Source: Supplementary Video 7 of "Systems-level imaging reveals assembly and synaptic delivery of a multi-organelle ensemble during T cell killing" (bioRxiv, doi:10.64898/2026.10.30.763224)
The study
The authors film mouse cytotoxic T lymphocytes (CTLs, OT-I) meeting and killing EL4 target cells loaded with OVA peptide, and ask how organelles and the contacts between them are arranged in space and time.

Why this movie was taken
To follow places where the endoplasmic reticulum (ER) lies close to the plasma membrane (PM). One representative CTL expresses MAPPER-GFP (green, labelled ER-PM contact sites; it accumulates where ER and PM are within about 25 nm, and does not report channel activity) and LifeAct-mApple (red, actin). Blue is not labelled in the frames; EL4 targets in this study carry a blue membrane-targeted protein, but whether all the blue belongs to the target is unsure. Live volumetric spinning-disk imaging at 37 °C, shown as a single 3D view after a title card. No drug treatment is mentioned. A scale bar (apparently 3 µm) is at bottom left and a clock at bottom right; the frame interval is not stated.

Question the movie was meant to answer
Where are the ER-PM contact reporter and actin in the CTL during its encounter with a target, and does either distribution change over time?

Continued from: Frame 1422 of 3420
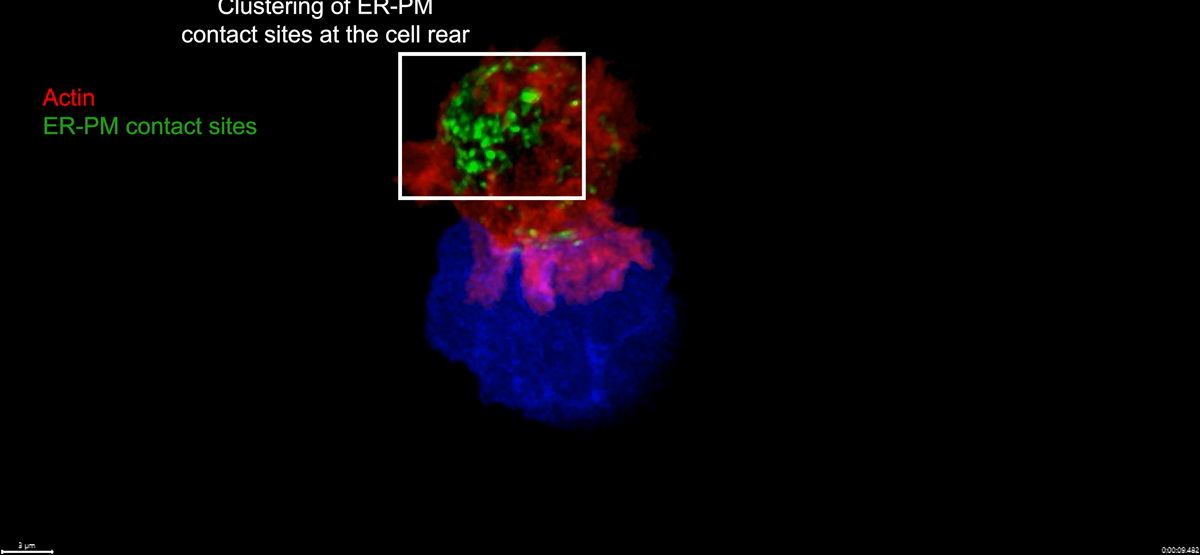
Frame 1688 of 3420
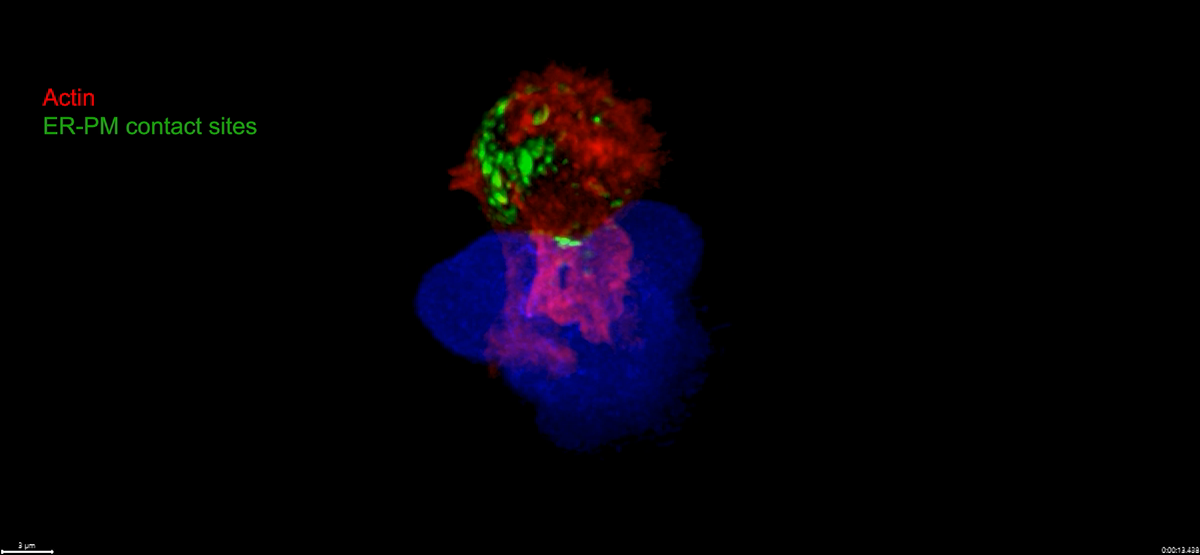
The EL4 target changes shape strongly while the CTL still holds it. After a pause near 9.5, its ridged surface smooths and a large rounded lobe swells beside the synapse by about 11; a second has risen on the opposite flank by 13. These look like blebs, where membrane lifts off a weakened cortex, and could follow perforin and granzyme delivery. Neither is labelled, and the target also changed its outline markedly in the first two clock steps, so ordinary deformation remains possible and death is not proven.

The CTL keeps its rear MAPPER cluster throughout, even as the LifeAct-rich protrusion beside it shrinks to a small spiky stub. A persistent cluster therefore does not depend on that protrusion being large. The synaptic streaks gather again into a short bright line, so contacts there seem to alternate between spread and compact arrangements. At the front, the finger-like lobe joins its neighbour around a small gap, while the flank lamella reaches far down the target. The CTL body rounds up above, but shows no detachment.

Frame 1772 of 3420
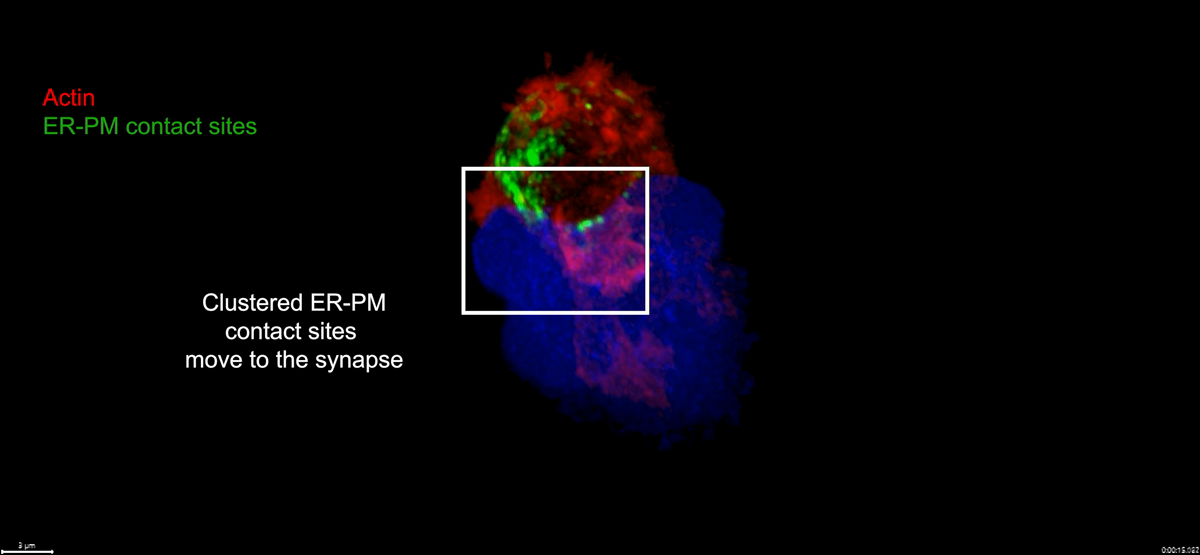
The CTL is now bringing its rear-side contact population towards the synapse. The lower end of the MAPPER cluster extends as a tapering streak along the cell's flank, roughly halving its distance from the synaptic row to about 2 µm by clock 15. The caption calls this movement to the synapse. Here the two groups remain separate and many contacts stay on the body, so the cluster is extending rather than relocating wholesale. Cortical ER is probably sliding along the membrane or forming new contacts ahead of old ones. Rolling of the whole CTL is a weaker explanation: as clock 14 is reached the streak's tip advances more than 1 µm, while two separate reporter bodies near the rear of the cell hardly move. The path follows LifeAct-poor cortex, consistent with sparse actin permitting access.

Meanwhile, the LifeAct-rich stub broadens into a wedge and the small gap in the front lobe closes. The EL4 lobe beside the CTL divides at a cleft, then rounds again, as dynamic blebs might, but death remains unproven.

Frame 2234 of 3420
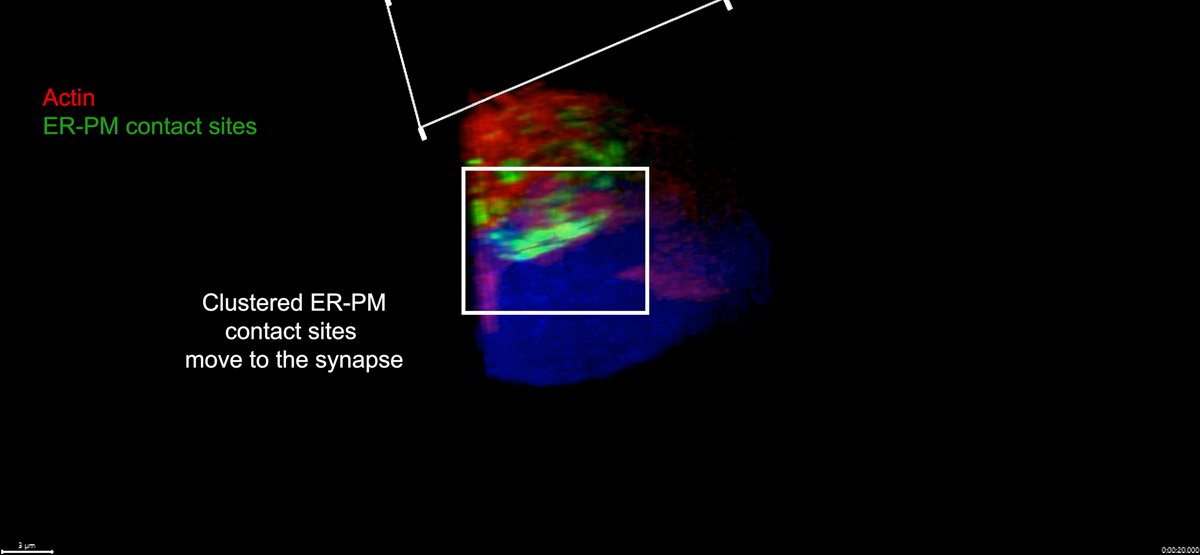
The CTL has now brought its clustered ER-PM contacts up to the synapse. Between clock 15 and 17 the flank streak advances and the row at the junction broadens, until MAPPER forms a nearly continuous arc from flank to synapse while the upper part of the cluster thins. By 20 a dense band lies against the EL4 cell, so much of the cluster appears to have relocated, beyond the extension I described earlier. Sparser contacts remain on the body, so this is redistribution, not complete transfer.

The view begins turning before the clock stops at 20, which exaggerates the band's length and makes the amount moved uncertain. Cortical ER probably slides forward or is remade contact by contact; whole-cell rolling could still contribute.

The LifeAct-rich wedge narrows to a spike and then disappears, as though that protrusion retracts while contacts pass nearby. The EL4 cell's clefts smooth into a rounder outline, partly because of the new angle. The target remains attached, and its death is still unproven.

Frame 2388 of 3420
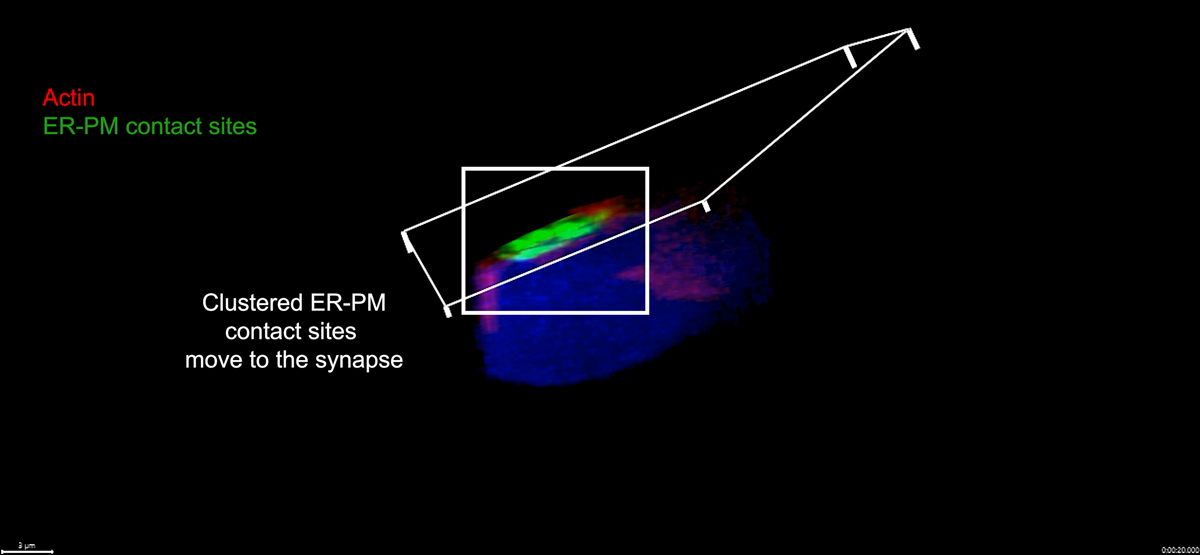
The CTL and its target are not changing: the clock stays at 20 while the cut plane sweeps from the CTL's rear towards the synapse, so the vanishing LifeAct-rich body and its MAPPER puncta are hidden, not lost.

The cut strengthens the case for contacts gathered at the synapse. The dense MAPPER band survives almost intact once nearly all the body is gone, so it lies in a shallow layer against the EL4 cell and is not rear signal projected forward. It is built from several closely packed patches with narrow gaps, suggesting many neighbouring appositions rather than one continuous sheet. LifeAct remains mainly at the band's two ends and is scarce over it, repeating the earlier actin-poor centre with actin-rich flanks, though the oblique view cannot show a full ring.

The cut cannot tell whether these contacts slid forward, were made anew or came with cell rolling. The puncta hidden with the body confirm that redistribution was incomplete.

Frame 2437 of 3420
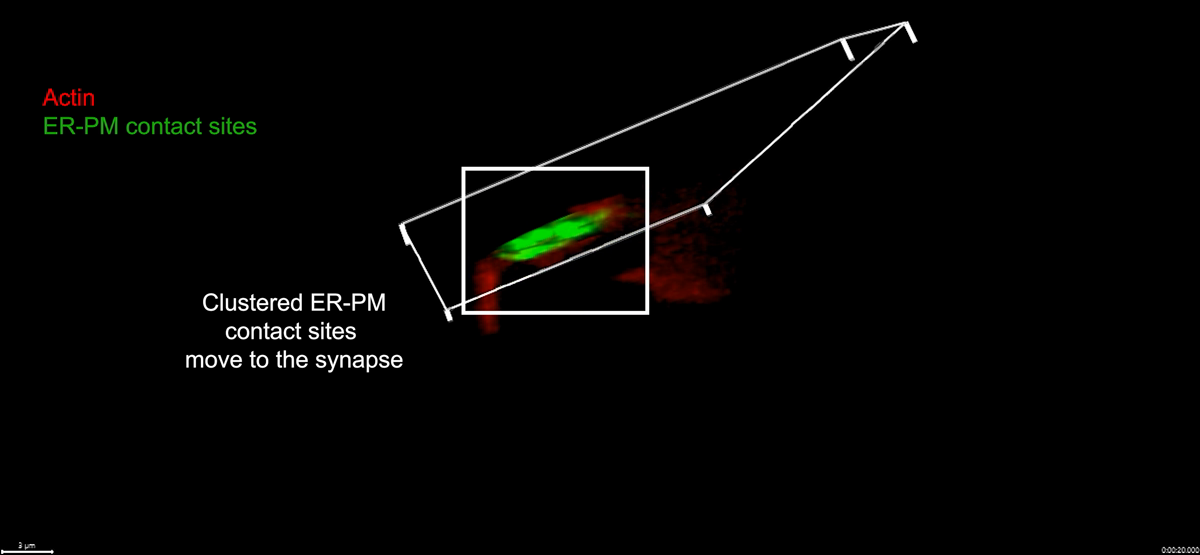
The CTL and its target are unchanged: the clock stays at 20 and the target-membrane channel is switched off, so the EL4 cell's disappearance is neither killing nor detachment.

Without that signal, the CTL's actin is easier to read. LifeAct flanks the MAPPER band at both ends, which fits an actin-poor centre packed with contacts. A thin, dim LifeAct strip also runs along the band's target-facing side. It could be a border of the contact zone, or part of a lamella spread further out over the target and seen almost edge-on; only a face-on view can separate these or show whether actin closes into a ring.

The MAPPER band keeps its shape, with narrow dark gaps including a lengthwise cleft, so the patchiness does not come from the target channel. Cortical ER probably meets the membrane in several neighbouring strips. A LifeAct arm reaches down the target's edge, while a fainter, separate patch is probably a distant part of a CTL lamella, its connection perhaps too thin to see or removed by the cut.

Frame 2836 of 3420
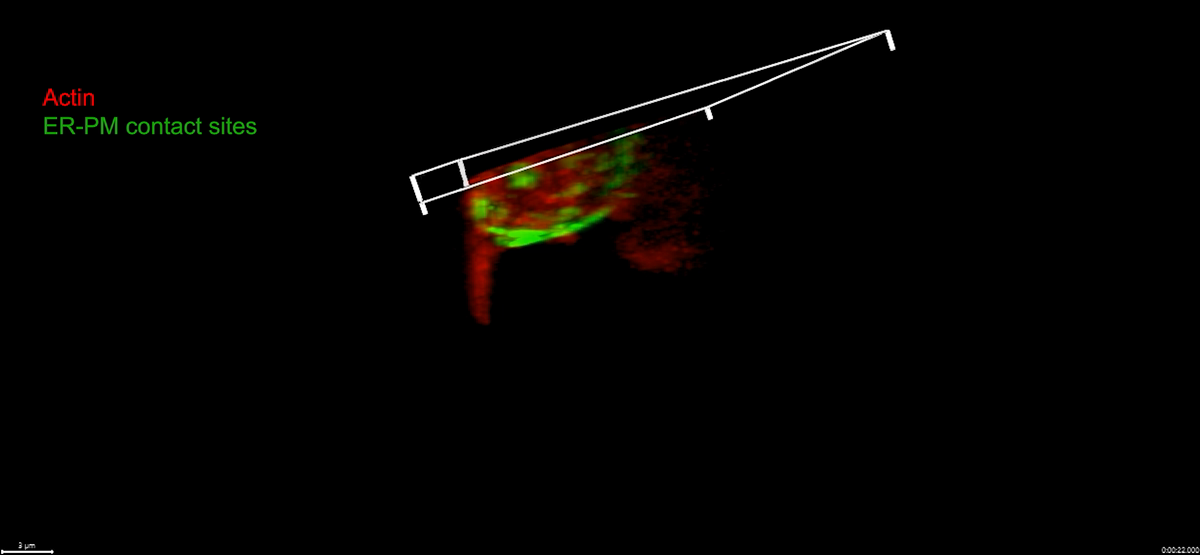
The CTL holds its ER-PM contacts as a broad plaque at the synapse, now the brightest MAPPER structure in view. As the view turns face-on at clock 20, the thin band opens into a patchy network about 6 by 4 µm, enclosing dark gaps. My "neighbouring strips" were therefore an edge-on impression: cortical ER probably meets the membrane as a mesh of patches. The dim LifeAct strip swings clear of the plaque, so it is part of an outlying lamella and not a border.

LifeAct is scarce over the plaque and touches it only in separate segments, so this actin-poor centre has no closed ring visible here, although the cut or thin actin could hide parts of one.

From 20 to 22 the patches rearrange while the plaque keeps roughly the same area, near 13 µm². The actin around it changes more: the segment at one end shrinks and disappears, while on the opposite side LifeAct grows and links the flank arm to neighbouring pieces. Actin support probably shifts around a stable contact zone, though the cell may also move past the fixed cut. The clock then holds while the view tilts and the cut withdraws. The returning LifeAct-rich body still carries scattered puncta, supporting incomplete redistribution. With the target channel off, the EL4 cell's fate cannot be judged.

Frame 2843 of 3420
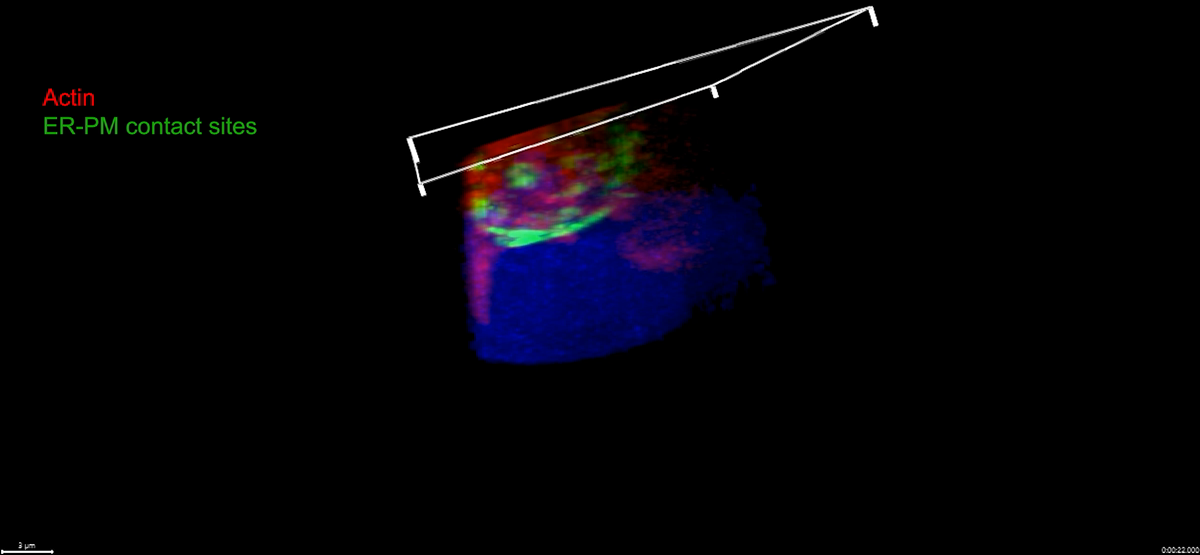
The CTL and its target are unchanged: the clock stays at 22 while the target-membrane channel returns and the cut withdraws slightly, so the reappearing EL4 cell is not a new arrival.

The EL4 cell is still attached, with a smooth, rounded outline and none of the large lobes seen earlier from other angles. Those lobes may have been absorbed or may be hidden here, so its death remains unproven. The MAPPER line follows the target's curved upper face, confirming that the contact plaque lies at the synapse. The LifeAct arm runs down the target's straight side, and the separate LifeAct patch falls over the EL4 cell, as expected if both are CTL lamellae gripping it.

Target-channel signal also covers much of the CTL body behind the synapse, around the rounded MAPPER body. It could be target lying in front or behind, membrane taken up by the CTL, or signal unrelated to the target; this single view cannot separate them.

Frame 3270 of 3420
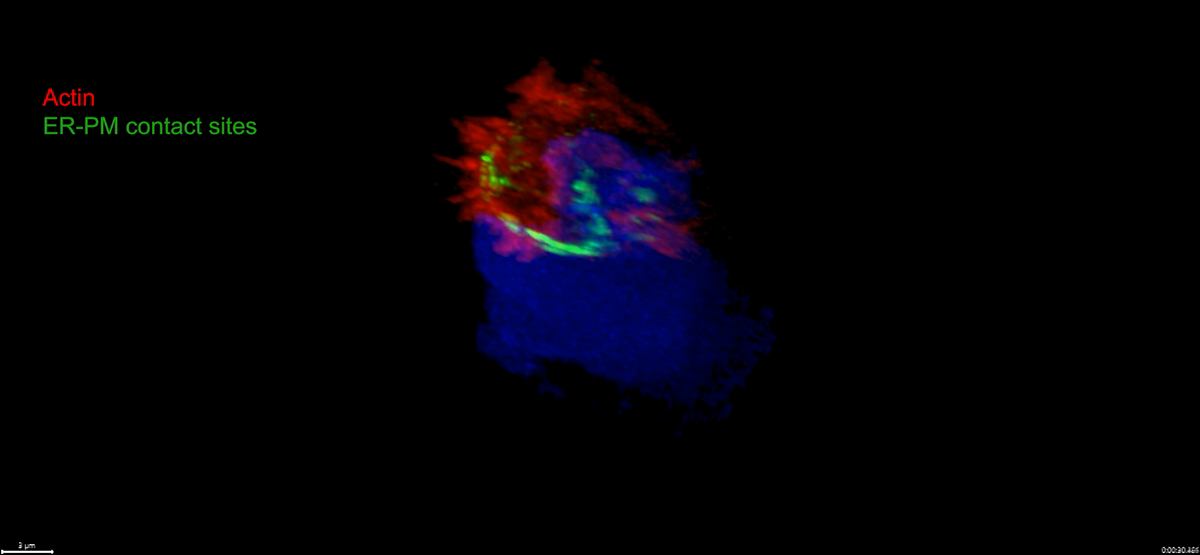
The CTL keeps its ER-PM contacts at the synapse while the actin gripping its target draws back. From clock 22 to about 30, a bright MAPPER line persists against the EL4 cell and bends with its surface. Further patches lie behind it, and a row of puncta returns along the CTL's spiky, LifeAct-rich flank, so contacts stay enriched at the synapse without becoming exclusive to it.

The formerly separate LifeAct patch now joins the synapse edge, supporting a CTL lamella. Both lamellae spread over the target until about 27.5, then shorten towards the synapse, probably as actin is disassembled or retracted, although the turning view contributes. Contacts therefore outlast much of this spreading.

Target-channel signal behind the synapse resolves into a large, partly LifeAct-rimmed domain that runs into the main EL4 signal. An embraced target lobe fits best, but membrane associated with the CTL or unrelated signal remains possible. At 29 a rounded piece of target-channel signal, about 4.5 by 3 µm, appears beside the EL4 cell's far end with no neck visible, and at 30 only an irregular projection of the target lies there. It could be a bleb whose connection is too thin to see, a shed fragment, or debris. The ragged outline at 30 arrives with that time step; death remains unproven.

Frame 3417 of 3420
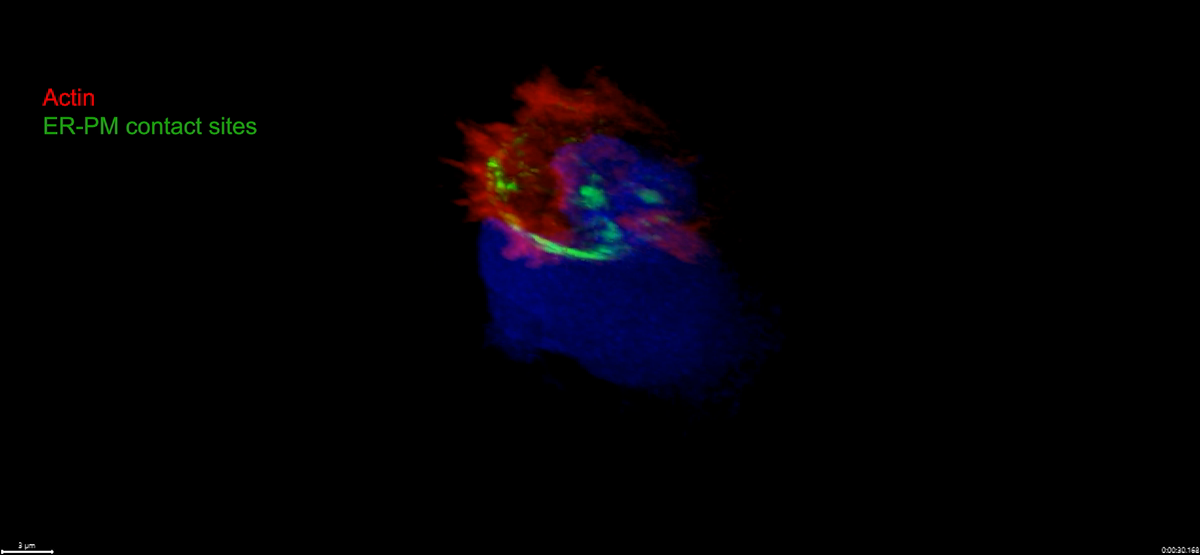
The CTL loses much of its MAPPER enrichment at the synapse while still holding its target, as the clock runs from about 30 to nearly 37. The single line first opens into near-parallel streaks with no time step, so that part is the synapse tilting into view. From 32 the change is real: the streaks shorten and dim, and the synapse's share of visible MAPPER falls from about two thirds at 31 to under a third by 37. Over the same steps, patches behind the line condense into a brighter body and then fragment, and flank puncta spread into a chain. Cortical ER is probably releasing the synaptic membrane and gathering elsewhere. The turning view exaggerates the shift after 33, but much of it happens before that turn. Some of the bodies behind may be internal ER, or contacts facing the domain there.

The EL4 cell reshapes more strongly, gaining a cleft and then a broad two-lobed form. That could be injury or ordinary deformation; death remains unproven. The clock finally runs back to about 30, so the restored line and shapes are not recovery. The target's edge there is softer than before, so its raggedness is weak evidence of injury. The domain behind the synapse, partly rimmed by LifeAct, persists, but its origin is unresolved.

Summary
A CTL needs actin to grip its target, while ER-PM contacts can support calcium entry and lipid exchange. The cells change in steps at whole clock values, so the clock counts time points rather than seconds; the study speaks of minutes. At 0 the CTL already holds the EL4 cell: MAPPER contacts crowd its rear and body, and few lie at the LifeAct-rich front. By 2 a contact row appears in an actin-poor synapse centre. From 2 to 13 this small population alternates between spread and compact, while LifeAct-rich lamellae spread over the target and the main cluster stays on the body. Between 13 and 20 that cluster extends along LifeAct-poor flank cortex and joins the synapse, forming a dense patchy plaque while some contacts remain behind. The plaque holds its area from 20 to 22 as the actin around it shifts, and a bright line lasts to about 30; after about 27.5 the lamellae appear to shorten. From 32 to 37 the synaptic contacts dim and shorten while bodies behind them brighten. Cortical ER probably reaches the membrane most easily where actin is sparse. The EL4 cell deforms and stays attached, but its death is not shown.

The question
The movie answers partly. Contacts begin mainly on the rear and body (frames 253–435), with a small group in the actin-poor synapse centre by clock 2 (frames 610–1072). The larger cluster reaches the synapse between about 13 and 20 (frames 1688–2234); the cut and face-on views confirm a plaque there (frames 2388–2836). Enrichment lasts to about 31 (frames 2843–3325), then the synapse's share of visible MAPPER falls from about two thirds to under a third (frames 3331–3403); the final frames rewind to 30. Actin also changes: its lamellae spread and retract, and it meets the contacts in segments with no closed ring visible. Both distributions therefore change. Unresolved are what happened before contact, true timing, and whether actin loss precedes ER arrival. This is one cell, offered as representative of five.

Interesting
1. The contact cluster advances from the flank as a group (frames 1688–2234). Cortical ER could slide, or contacts could be remade ahead of old ones. Rolling of the whole CTL is less likely early on, because other reporter bodies hardly move while the streak first advances. I am fairly sure of the redistribution, unsure of its mechanism. Photoconverting a MAPPER variant at the rear, alongside a surface landmark and centrosome marker, would separate these.

2. The synaptic plaque is a mesh with gaps (frame 2836) that later shrinks (frames 3331–3403). Gaps might leave membrane free for granule docking, or might simply reflect resolution or reporter level; the later loss might mark the end of signalling. I am moderately sure of both changes, and their function is a guess. Imaging granule fusion with MAPPER, plus electron microscopy, would test it.

3. A target-channel domain, partly LifeAct-rimmed, sits behind the synapse (frames 2843–3417), and a separate rounded piece appears beside the target at clock 29 (frames 3205–3247). The domain could be an embraced target lobe, membrane taken by the CTL, or unrelated signal; the piece could be a bleb, a fragment or debris. I am confident both are there, not of their origin. Unlabelled targets, a separate CTL-membrane marker and a death reporter would distinguish these.

